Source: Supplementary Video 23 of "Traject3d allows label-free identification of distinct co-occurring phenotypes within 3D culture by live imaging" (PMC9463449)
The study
The authors grow human PC3 prostate cancer cells and PC3-derived sublines from single cells into spheroids on a thin Matrigel layer, film them in phase contrast, and track each object. Software assigns a state (letters A to P) at each time from size, shape and movement, then groups spheroids with similar state sequences into numbered trajectories.

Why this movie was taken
It animates one trajectory, one of a set of 23. Panels, left to right: a motif in which letter height is the proportion of each state per 12 h interval; a map of states arranged by principal components, with outlines for states and grey lines and circles for changing or keeping state (darker means a higher proportion); a phase image of a computer-chosen representative spheroid, its outline coloured by current state (same colours as the letters); and a plot of Area (red), Displacement (green) and DistanceTraveled (blue) against frame number. Images were taken hourly with a 10x objective; the printed clock runs from 1 to 96 h. No scale bar is visible. The particular subline or treatment of the spheroid shown is not stated.

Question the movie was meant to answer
How do the size, shape, movement and assigned state of spheroids in this trajectory behave over time?

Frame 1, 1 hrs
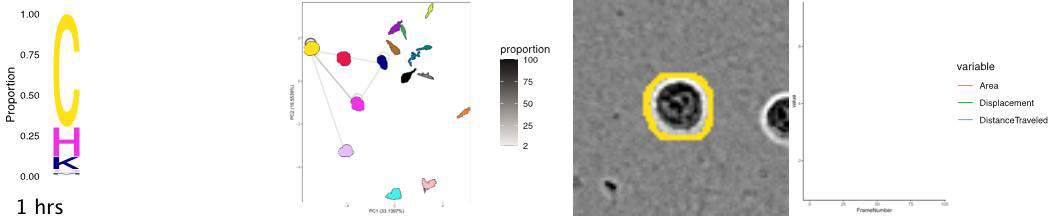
PC3 cells, a human prostate cancer line, are growing here on a thin bed of Matrigel, a laminin- and collagen IV-rich basement membrane extract. In such cultures generally, a single cell divides and its daughters stay joined by cell-cell adhesions, building a spheroid. Integrins bind the matrix, while cortical actomyosin tension and cohesion keep the outline round. When protrusion and traction on the matrix win instead, cells elongate, spread or crawl. Area therefore reports mainly growth, though spreading also raises it, and the two movement measures report migration. The experiment asks how these behaviours unfold over four days in spheroids that share a state sequence.

At 1 h the representative object is compact and nearly circular, with a smooth edge, a bright phase halo and no visible protrusions, so it is probably under cortical tension and not spreading on the matrix. Its mottled interior does not reveal whether it is one cell or a small cluster. It is assigned state C, which holds roughly 70% of the group in this first interval; most of the rest are in H, with fewer in K, so the population starts fairly uniform. A similarly round neighbour lies nearby, not touching it. Growth and movement cannot yet be judged, because the plot is still empty.

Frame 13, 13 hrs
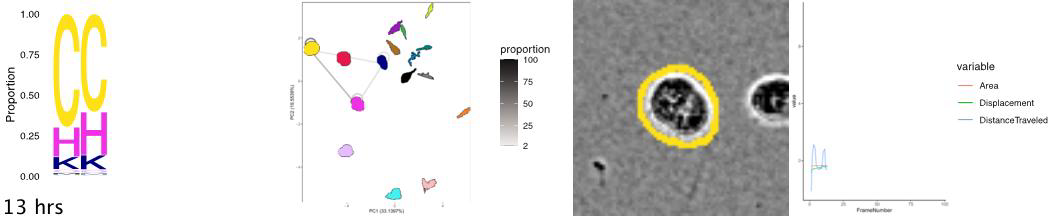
The cell divides and its daughters stay together, the first step in building a spheroid from one founder. It is still round at 6 h, but at 7 h a cleft splits it into two lobes, and at 9 h a bright boundary separates two similar halves. This fits cytokinesis, in which an actomyosin ring pinches the cell in two, and suggests the object at 1 h was a single cell. The two lobes alternate with a single rounded outline at 8 and 10 h, so the pair is probably turning and sometimes shows one daughter partly above the other. The smooth oval at 13 h is therefore not clear evidence of compaction. Cadherin-based compaction may even be weak here, because PC3 cells express mainly N-cadherin and lack α-catenin (PMC3554680), although sublines can differ.

The outlined area rises by about a third, little more than the quarter expected when one sphere becomes two equal spheres of the same total volume lying side by side. Between 1 and 10 h the cell also shifts toward its neighbour by about a third of its body diameter relative to nearby debris, so it is not wholly still. The DistanceTraveled spikes near 3 and 11 h occur at the same hours in other trajectories' plots, so they probably reflect shared image shifts and not this cell. The spheroid stays in C apart from H at 12 h, and in the group C slips to about 60% as H rises. The neighbour also becomes notched near 9 h, probably dividing too.

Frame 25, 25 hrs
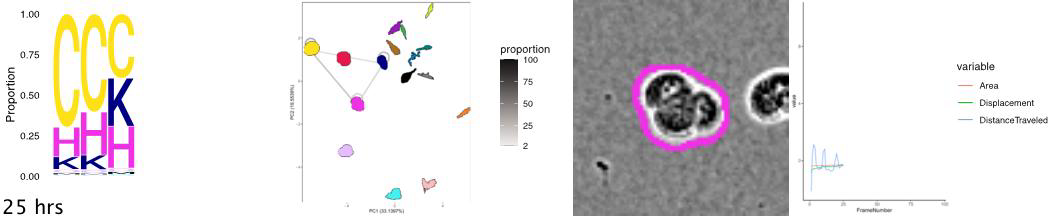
The daughters remain a cohesive, compact cluster for most of this interval, then the cluster becomes three-lobed. Up to 24 h the outer contour stays nearly round, while the bright cell-cell boundary lies obliquely at 19 h, is forked at 20 h and has another orientation at 23 h; at 24 h it curves around one rounded cell. The cluster is probably rotating, or its cells are sliding past each other, and the fork hints that a third cell may already be present by 20 h.

At 25 h a smaller lobe bulges beside two larger ones, within one hour of a compact outline. Mitotic rounding and cytokinesis could loosen the contour this way, but rearrangement of cells already present and previously stacked out of view is at least as likely. The irregular outline moves the spheroid from C to H.

The outlined area grows by roughly a fifth between the first and second halves of the interval, so the cells are enlarging or multiplying. The cluster holds its place relative to nearby debris, and the DistanceTraveled peak near 20 h is shared with other trajectories, so it does not show local movement here. Across the group, C falls to about 40% as K expands to about 30%, so the spheroids are diversifying.

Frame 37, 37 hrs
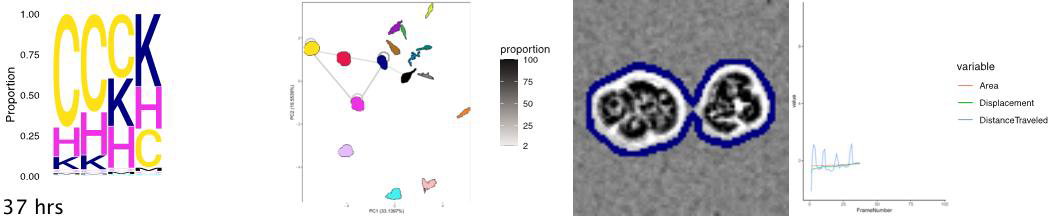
The cluster pulls itself compact again, then comes into contact with its neighbour. By 27 h the three lobes of 25 h have drawn into a smooth contour with one cleft. A crescent lies along one side at 30 h, the profile is angular at 31 h, and by 33 h the cluster is nearly circular, consistent with cells re-adhering under cortical tension and shifting over one another. The small nub in the outline at 31 h is at least partly a tracing kink. The DistanceTraveled peak at that hour is shared with other trajectories, so it reports nothing about this cluster.

At 37 h, within an hour of a round profile, the original cluster shows several lobes, and it meets its lobed neighbour at a narrow neck. The two are tracked as one object, which moves from C to K. Against nearby debris the cluster has barely moved since 13 h, while its outlined area has grown by more than 40%, so growth of both clusters probably closed most of the gap. Because their bright halos touch, the shared outline does not prove adhesion, and neither cluster has yet flattened against the other. K here reflects pairing, not elongation of cells. Across the group K reaches about 45% while C drops to about a quarter, perhaps partly through similar encounters.

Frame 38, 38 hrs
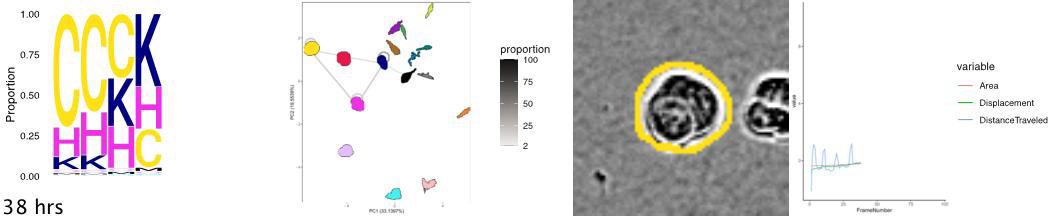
The two clusters are outlined separately again within an hour, so the contact at 37 h was probably a brief touch or merged halos, without a firm cadherin-type junction. A narrow gap of bare matrix separates them, about as wide as it was at 36 h. The original cluster has gone from several lobes back to a compact, nearly round profile, which would draw its edge back slightly, but only a small shift of either edge is needed to open so narrow a gap. Rotation or cells stacking in depth could change the profile as readily as cortical tension.

A curved bright boundary outlines one rounded cell pressed against, or partly over, a larger mass, consistent with a cohesive cluster of several cells. Its return from K to C reflects being outlined alone and round again, so K at 37 h was a fleeting joint outline. The outlined area halves as the neighbour drops out. The plotted Area curve shows no such step, so it does not follow this one object and probably describes the group.

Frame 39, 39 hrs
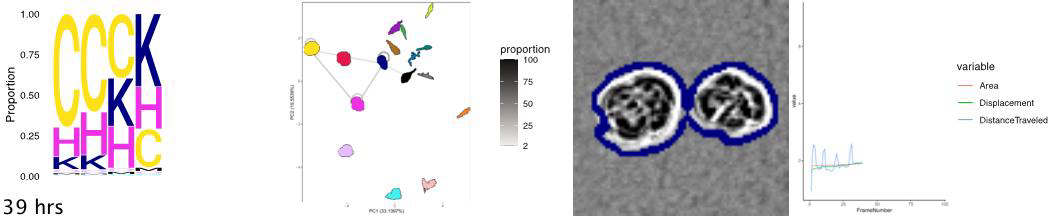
The two clusters are again close enough to be tracked as one object, but they remain two separate cohesive units. Their facing sides are still rounded, and they meet at only a narrow point; adhering clusters would be expected to broaden and flatten that contact. The return from C to K one hour after the reverse switch therefore reports marginal proximity, with small edge movements enough to join or part the outlines.

Inside the original cluster, the curved boundary around one rounded cell has given way to several smaller, mottled domains, and its far margin is notched. Its cells have probably slid or rotated within the cluster, although a change in focus or a division could look similar. The neighbour shows a straight bright cleft among several domains, so it too is a small cluster. Its appearance in full reflects recentring on the joint object, and nothing suggests that either cluster has crawled.

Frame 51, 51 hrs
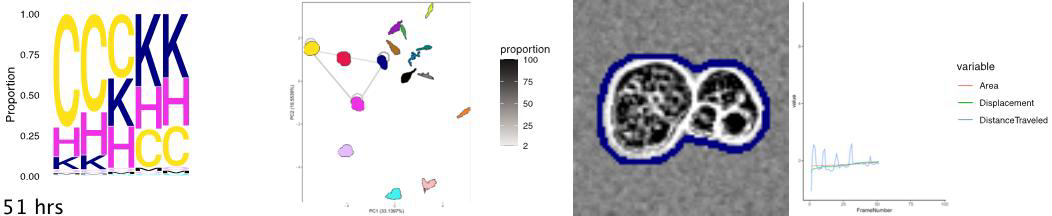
The two clusters go from touching to holding a broad, lasting contact. At 41 h they still meet only at a point, but at 42 h the original cluster elongates toward its neighbour and the neck widens within the hour to about half its height. From 44 to 45 h the facing sides lie along a nearly straight boundary, and by 51 h the neck is wider still, so pairing now persists and keeps the object in K. Reshaping and growth probably pressed the clusters together, and cadherin-type adhesion may now hold them, although a bright boundary still separates the two and their cells have not visibly mixed.

Inside the original cluster, a crescent-shaped cell appears beside a larger mass at 43 h and is no longer distinct by 45 h, suggesting rearrangement. The neighbour shows three rounded bodies at 48 h, one rounded mass at 50 h, and several rounded cells at 51 h, two of them small. Recent divisions are possible, but repeated loosening, or dying cells, could look similar.

The joint outline enlarges by roughly a quarter over the interval, so the pair is growing or spreading. A small DistanceTraveled peak near 45 h is shared with other trajectories. The group's mix barely changes, with K near 40%.

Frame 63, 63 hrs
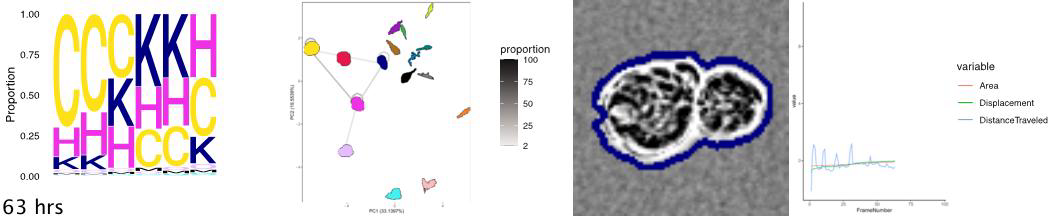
The neighbouring cluster repeatedly loosens and rounds up again, while the broad contact with the original cluster holds. Small rounded bodies bulge outward from 52 to 54 h, draw in by 56 to 58 h, protrude again from 59 to 62 h and are gone at 63 h, leaving one compact, mottled mass. Each has its own bright rim, measures about three quarters of the diameter of a first-division daughter, and similar bodies recur over three or four successive hours. Blebs in another cancer line expand within about 30 s and retract within about 2 min (PMC9016622), so these bodies are more likely loosely held cells pulled back by adhesion and cortical tension. Fragments of dying cells are possible, but the return to a smooth contour makes extensive death less likely.

The original cluster stays nearly round until 61 h, then gains a notched outer margin and curved internal domains by 63 h, probably through rearrangement, though division is possible. A bright boundary still separates the clusters, so they have not visibly merged.

The outlined area swells when bodies protrude and shrinks when they return, without a clear net gain from 55 h, so this is local remodelling. The pair remains in K, although the group's K drops to below 20% as H and C expand.

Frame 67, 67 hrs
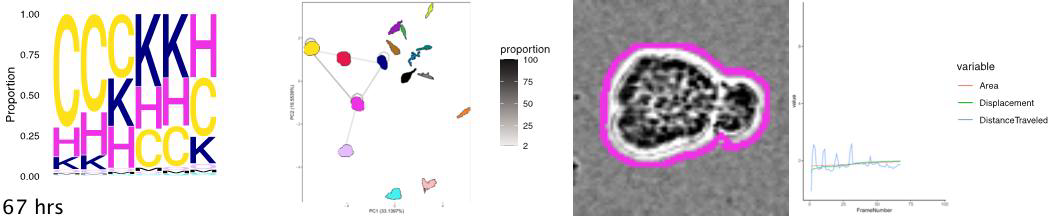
The pair is becoming more compact as the two clusters grow unequal in profile, with the neighbour shrinking to a small cap by 67 h while the original cluster broadens. The joint outline changes by only a few percent, so this looks like redistribution within the pair and not growth. Cells from the neighbour may be joining the larger mass, or the neighbour may be sliding partly over or under it; cohesion and cortical tension could drive either, since both reduce exposed surface.

At 66 h a curved bright boundary outlines one rounded cell in the original cluster, right at the junction, which is a clear bright line. By 67 h that cell is no longer distinct and the junction looks interrupted, possibly the start of merging, though one frame cannot separate this from overlap in depth. The neighbour, round at 64 h and lobed at 65 h, keeps remodelling.

The shorter, less evenly two-lobed outline moves the pair from K to H at 65 h.

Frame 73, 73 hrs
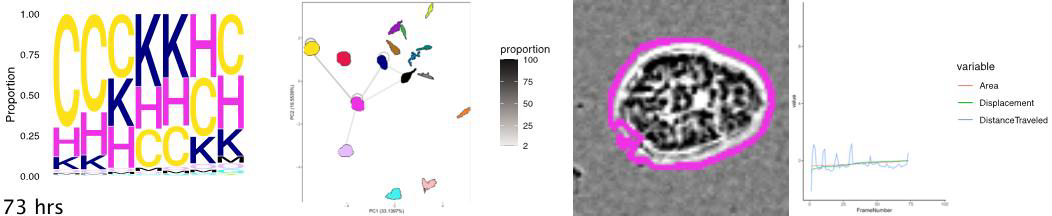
The two clusters coalesce into one rounded outline, mostly between 69 and 72 h. A bright boundary still separates them at 68 and 69 h. By 70 h that boundary is broken and the neck wide; at 71 h the neighbour is only a shoulder on a shared oval, and by 72 h the contour is smooth. Cell aggregates generally round up like this when adhesion and cortical tension minimise exposed surface. Merging inside lags behind the outline: a bright line still sets off the tapered end at 73 h, and cells cannot be traced well enough to show mixing. Overlap in depth may contribute.

A rounded cell bulges from the original cluster's margin at 69 h and is not distinct at 70 h; it could be a mitotic or loosely held cell.

The switches from H through K and C back to H accompany an outline that becomes only gradually less elongated, so it probably lies near the border between states. The outlined area rises only slightly from 68 to 73 h, favouring reshaping of existing cells over rapid growth. Across the group, C regains the lead at just under 40%.

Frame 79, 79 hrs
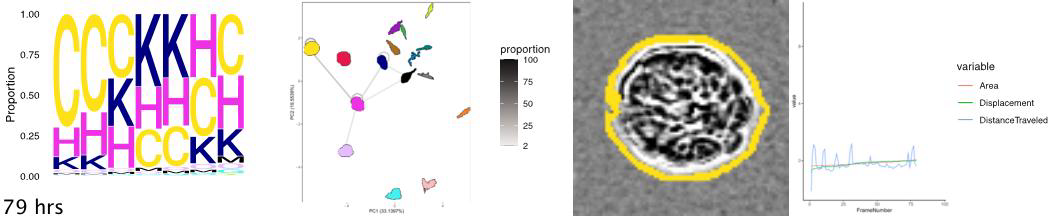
The joined cells hold together as one spheroid and keep rounding up, as adhesion and cortical tension draw in the tapered end left at 73 h until the contour is nearly circular at 79 h. The spheroid stays in C from 74 h, as expected for a less elongated outline.

Rounding is not smooth. At 76 h a small rounded body bulges from the margin and an irregular bright boundary partly sets off the tapered end, so the two former clusters are still not fully merged inside. The body lies flatter at 77 h and is gone by 78 h. Because it can be followed over two successive hours, it was more likely a loosely held cell being drawn back than a single bleb, which in other cancer cells lasts only minutes (PMC9016622). At 79 h a bright rim outlines an oval cell or cell pair near the margin, so cells are still rearranging, or possibly dividing.

The outlined area rises by about a tenth, so reshaping in place still dominates. The late DistanceTraveled peaks near 73 and 77 h are shared with other trajectories and probably reflect image shifts, not this spheroid's movement.

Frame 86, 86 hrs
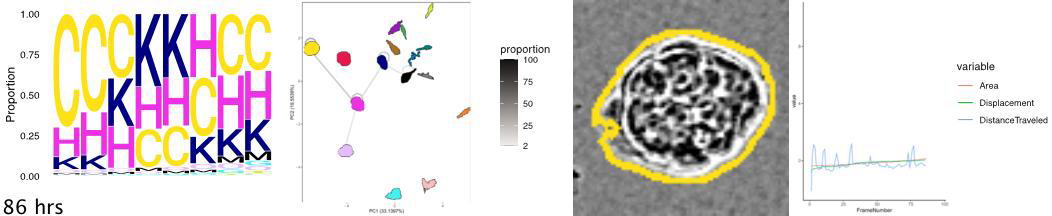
The two former clusters now persist as one cohesive spheroid, while its cells keep shifting inside a largely rounded envelope. It is in C except at 82 h, when a slightly more elongated outline puts it in H. At 81 h bright boundaries divide the interior into several rounded cells or cell groups, but by 83 h that arrangement has become a finer mosaic, with a pale, low-contrast cap at one margin. At 85 h a bright cleft sets off a lobe at the margin, and by 86 h the lobe has been drawn back in. Hour-to-hour rearrangement, with adhesion and cortical tension restoring the contour, would explain this; rotation, focus changes or divisions could contribute. The old junction does not return as one persistent line, supporting lasting coalescence.

A tiny body at the margin at 83 h is gone by 84 h, and a small projection with pale material beside it stands on the opposite side at 86 h. These may be loosened surface cells, blebs or adhering debris.

The outlined area rises by about a fifth between 81 and 86 h, after changing little through the coalescence, so the spheroid is now enlarging visibly, by growth, by spreading, or both. Across the group, C still leads, at about 35%, closely followed by H.

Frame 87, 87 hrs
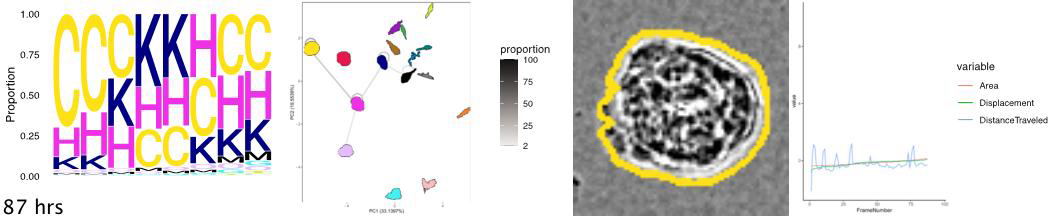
The spheroid stays cohesive and nearly round, in state C, while its interior changes again within the hour. The rounded, ring-like domains and short bright clefts near one margin at 86 h have given way to a finer mosaic, bordered on the side away from the former projection by a smooth, curved band that follows the contour. Outer cells may be flattening around the mass as adhesion and cortical tension smooth its surface. However, rotation or a small focus shift could produce the same change, because phase contrast superimposes cells stacked in depth and individual cells cannot be followed.

The small projection seen at 86 h is no longer distinct, although the traced edge there is still ragged and some pale material still fringes that margin. A surface cell flattening back, a bleb retracting or debris drifting off could each explain this. The outlined area hardly changes within the hour, so this is local remodelling.

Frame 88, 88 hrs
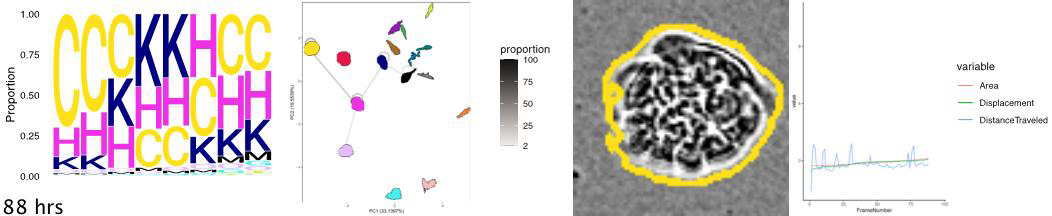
An outer part of the spheroid bulges while the mass stays cohesive. Beside the smooth curved band seen at 87 h, a broad, smooth-edged lobe now rises from the margin and ends in a distinct notch. Its interior is more even than the coarse mosaic beneath it, and it runs into the band. This fits one peripheral cell, or a small group, spread over the mass and partly rounding up, perhaps as its local adhesion loosens or cortical tension rises. A large bleb could also look smooth and even, and rotation could bring an existing lobe to the edge. The band's persistence slightly favours a real surface layer over a passing focus effect, although that layer is not steadily smoothing the spheroid.

A ring-like domain also becomes clear deeper inside, probably a rounded cell, though superimposed cells could mimic one. The spheroid remains in C and its outlined area changes by only a few percent, so this is local remodelling.

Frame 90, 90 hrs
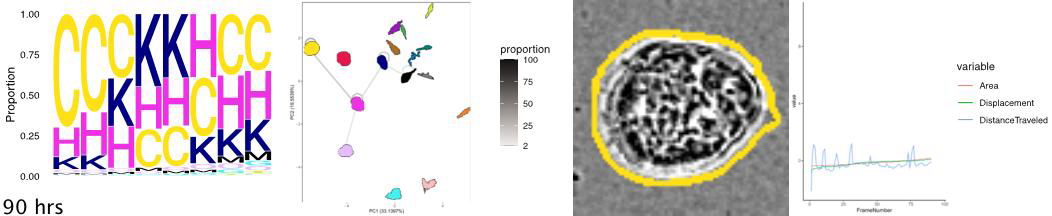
The spheroid draws its bulge back in and rounds up again, passing through a briefly divided arrangement. At 89 h the lobe seen at 88 h has merged into a broader domain, which a bright cleft partly separates from the rest of the mass and a marginal notch marks on the far side. By 90 h the cleft and notch are gone, leaving a fine mosaic inside a smooth contour that tapers slightly at one end. Cells or cell groups probably slid past one another, then adhesion and cortical tension closed the gap. Rotation bringing an internal boundary edge-on is equally plausible, so a one-hour cleft does not show that the two founding clusters are separating.

Concentric bands now follow the margin opposite the band of 87 to 88 h. A surface layer fixed on one side is therefore less likely, leaving rotation, shifting surface cells or focus-dependent fringes.

The spheroid stays in C. Its outlined area dips at 89 h, where the trace cuts inside a ragged margin, and by 90 h is slightly larger than at 88 h, so the rounding is not a contraction of the whole mass.

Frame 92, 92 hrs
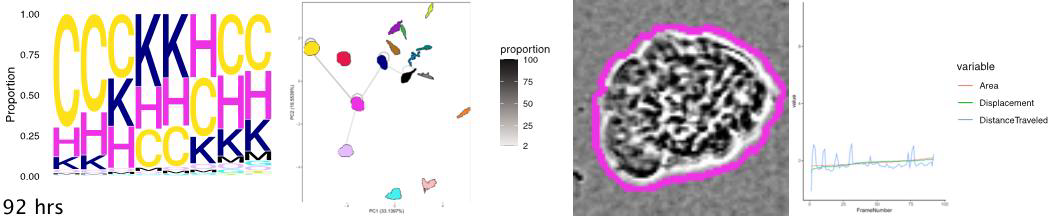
The spheroid loosens along one side, where peripheral cells push or spread outward while the rest of the mass stays cohesive. At 91 h pale, low-contrast lobes bulge from the margin that carried concentric bands at 90 h, with a notch at one end, and the interior mosaic coarsens. By 92 h this side has broadened, and a smooth, rounded lobe with a dark rim stands out at one corner. The halo is much weaker along this side than on the opposite side, as expected where cells are thinner or flatter. Cells lying on the surface may be spreading, or partly rounding up as adhesion or tension shifts; a mitotic cell or rotation of a deeper lobe could look similar. Because the lobes arise where the bands lay, those bands may have been partly real surface cells.

The switch from C to H comes at 92 h, not with the ragged trace at 91 h, so it probably reflects a real loss of roundness. The outlined area rises by almost a tenth from 90 to 92 h, so the bulging side adds to the profile.

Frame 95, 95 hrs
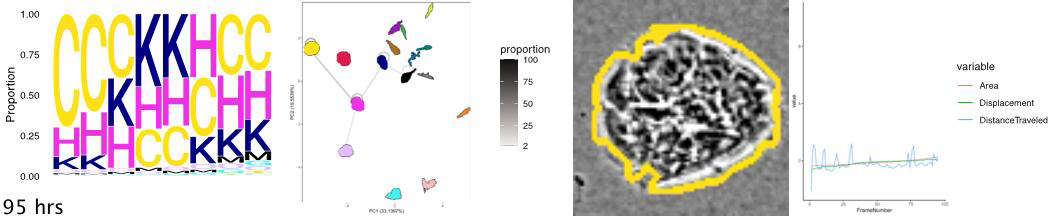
The spheroid draws the rounded lobe on its loosened side back in within about two hours, then its cells regroup along new internal boundaries. The lobe of 92 h is already flatter and fainter at 93 h, and by 94 h it is absorbed into a contour with fine bands following that margin. A change spread over hours fits a loosely held or spreading cell better than a single bleb, and nothing shows two daughters as a division should.

Bright clefts fan through the interior at 94 h, and by 95 h a straight one runs inward from a marginal notch. Cell groups are probably sliding past one another, though rotation could turn existing boundaries edge-on, and one frame cannot show the spheroid splitting.

It returns to C by 93 h and stays there despite a ragged trace at 94 to 95 h. Although the lobe is drawn in, the outlined area stays close to its 92 h size, and the bright halo around the margin weakens further. A thinner, flatter edge would do both, so the spheroid may be spreading on the matrix as well as growing; a thicker mass scattering more light, or some defocus, could also dim the halo.

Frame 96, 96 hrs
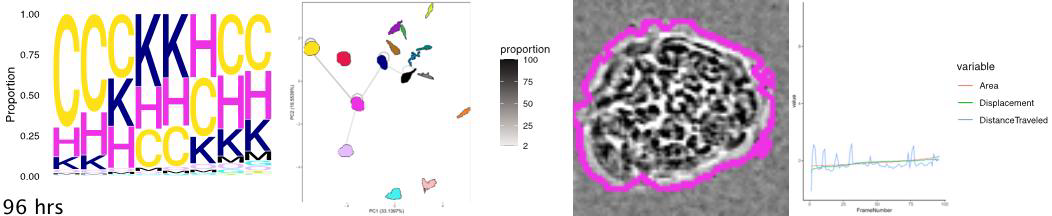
The spheroid stays whole as its cells regroup again. The straight cleft of 95 h has broken into shorter, branching bright boundaries around several rounded domains, so it was not the start of splitting. Cell groups probably slid and re-adhered, though rotation or focus could also redraw these boundaries. The side below the old cleft now bulges as a broad, pale lobe, and a faint, small projection sits at the marginal notch, perhaps a loosened surface cell or a bleb. This more lobed outline probably explains the switch from C to H, although the trace is also ragged.

The film ends with one cohesive spheroid built from two clusters, alternating between rounding and local loosening. Its late expansion is marked: since about 80 h the outlined area has grown by roughly 40%, after changing little during coalescence, while the bright halo has dimmed and pale lobes have recurred along one side. Growth with flattening and spreading at the margin would explain this, although a focus change cannot be fully excluded. The gently rising Area curve does not show it, because that curve does not follow this one object.

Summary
PC3 cells build this spheroid by dividing, staying attached and reshaping together, and then by joining a neighbouring cluster. The round founder probably divides between 6 and 9 h, and its daughters stay together, showing two lobes at some hours and one oval at others. A three-lobed cluster appears at 25 h and is compact again by 33 h. The neighbour is outlined with it at 37 h, alone again at 38 h and jointly from 39 h. Their contact broadens at 42 h and flattens by 45 h, and their outer outlines merge between 69 and 72 h, although a boundary lingers inside until about 76 h. Until 96 h the mass stays whole while lobes bulge and are drawn back and internal boundaries change hourly. From about 80 h it also expands by roughly 40% as its bright halo dims, probably by growth with some flattening and spreading.

Cell-cell adhesion and cortical actomyosin tension probably restore the contour, while division and rearrangement disturb it. No molecule was imaged, so these causes are inferred, and rotation or cells overlapping in depth could mimic some internal changes.

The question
The movie answers partly. Spheroids in this trajectory start mostly round, in state C. K leads from about 37 to 60 h, then H, and C leads again from 73 h at 35 to 40%, so later behaviour is mixed. The representative is mostly C until 38 h, with H at 12 and 25 h and K at 37 h. It is K from 39 to 64 h, H from 65 to 70 h, and then passes through K, C and H from 71 to 73 h. From 74 h it is C except for H at 82, 92 and 96 h.

Its outlined area enlarges roughly eightfold: about twofold before pairing, nearly twofold when the neighbour is included and about twofold afterwards. The plotted Area curve shows no step at pairing, so it probably describes the group. DistanceTraveled peaks fall at the same hours in other trajectories and probably reflect shared image shifts, so they say little about this spheroid. Against nearby debris, the founder shifts about a third of its body diameter toward its neighbour by 10 h and then holds its place until 38 h. Later movement cannot be judged from the recentred crops.

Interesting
First, two clusters coalesce long after contact: the contact broadens at 42 h but the outlines merge only at 69 to 72 h. Junction maturation or clearing of matrix between them could set this delay. PC3 cells express mainly N-cadherin and lack α-catenin (PMC3554680), which might weaken junctions and slow merging. I am confident of the joined outline, less of cell mixing. Differently labelled clusters, imaged confocally with N-cadherin blocked, α-catenin restored or myosin II inhibited, would test it.

Second, rounded bodies and lobes protrude and return over hours (52 to 62 h, 76 to 78 h, 92 to 94 h), and the spheroid finally expands while its halo dims. Blebs in another cancer line retract within about 2 min (PMC9016622), so loosely held or spreading cells are likelier; I am sure of the shape change, unsure of its cause. Membrane and histone reporters imaged every few minutes, with confocal height measurements, would separate these.

Third, state K here accompanies two touching clusters, so spheroid encounters may contribute to the group's K phase. That is clear for this object but speculative for the group. Counting neighbours before each K transition, and plating at lower density, would test it.

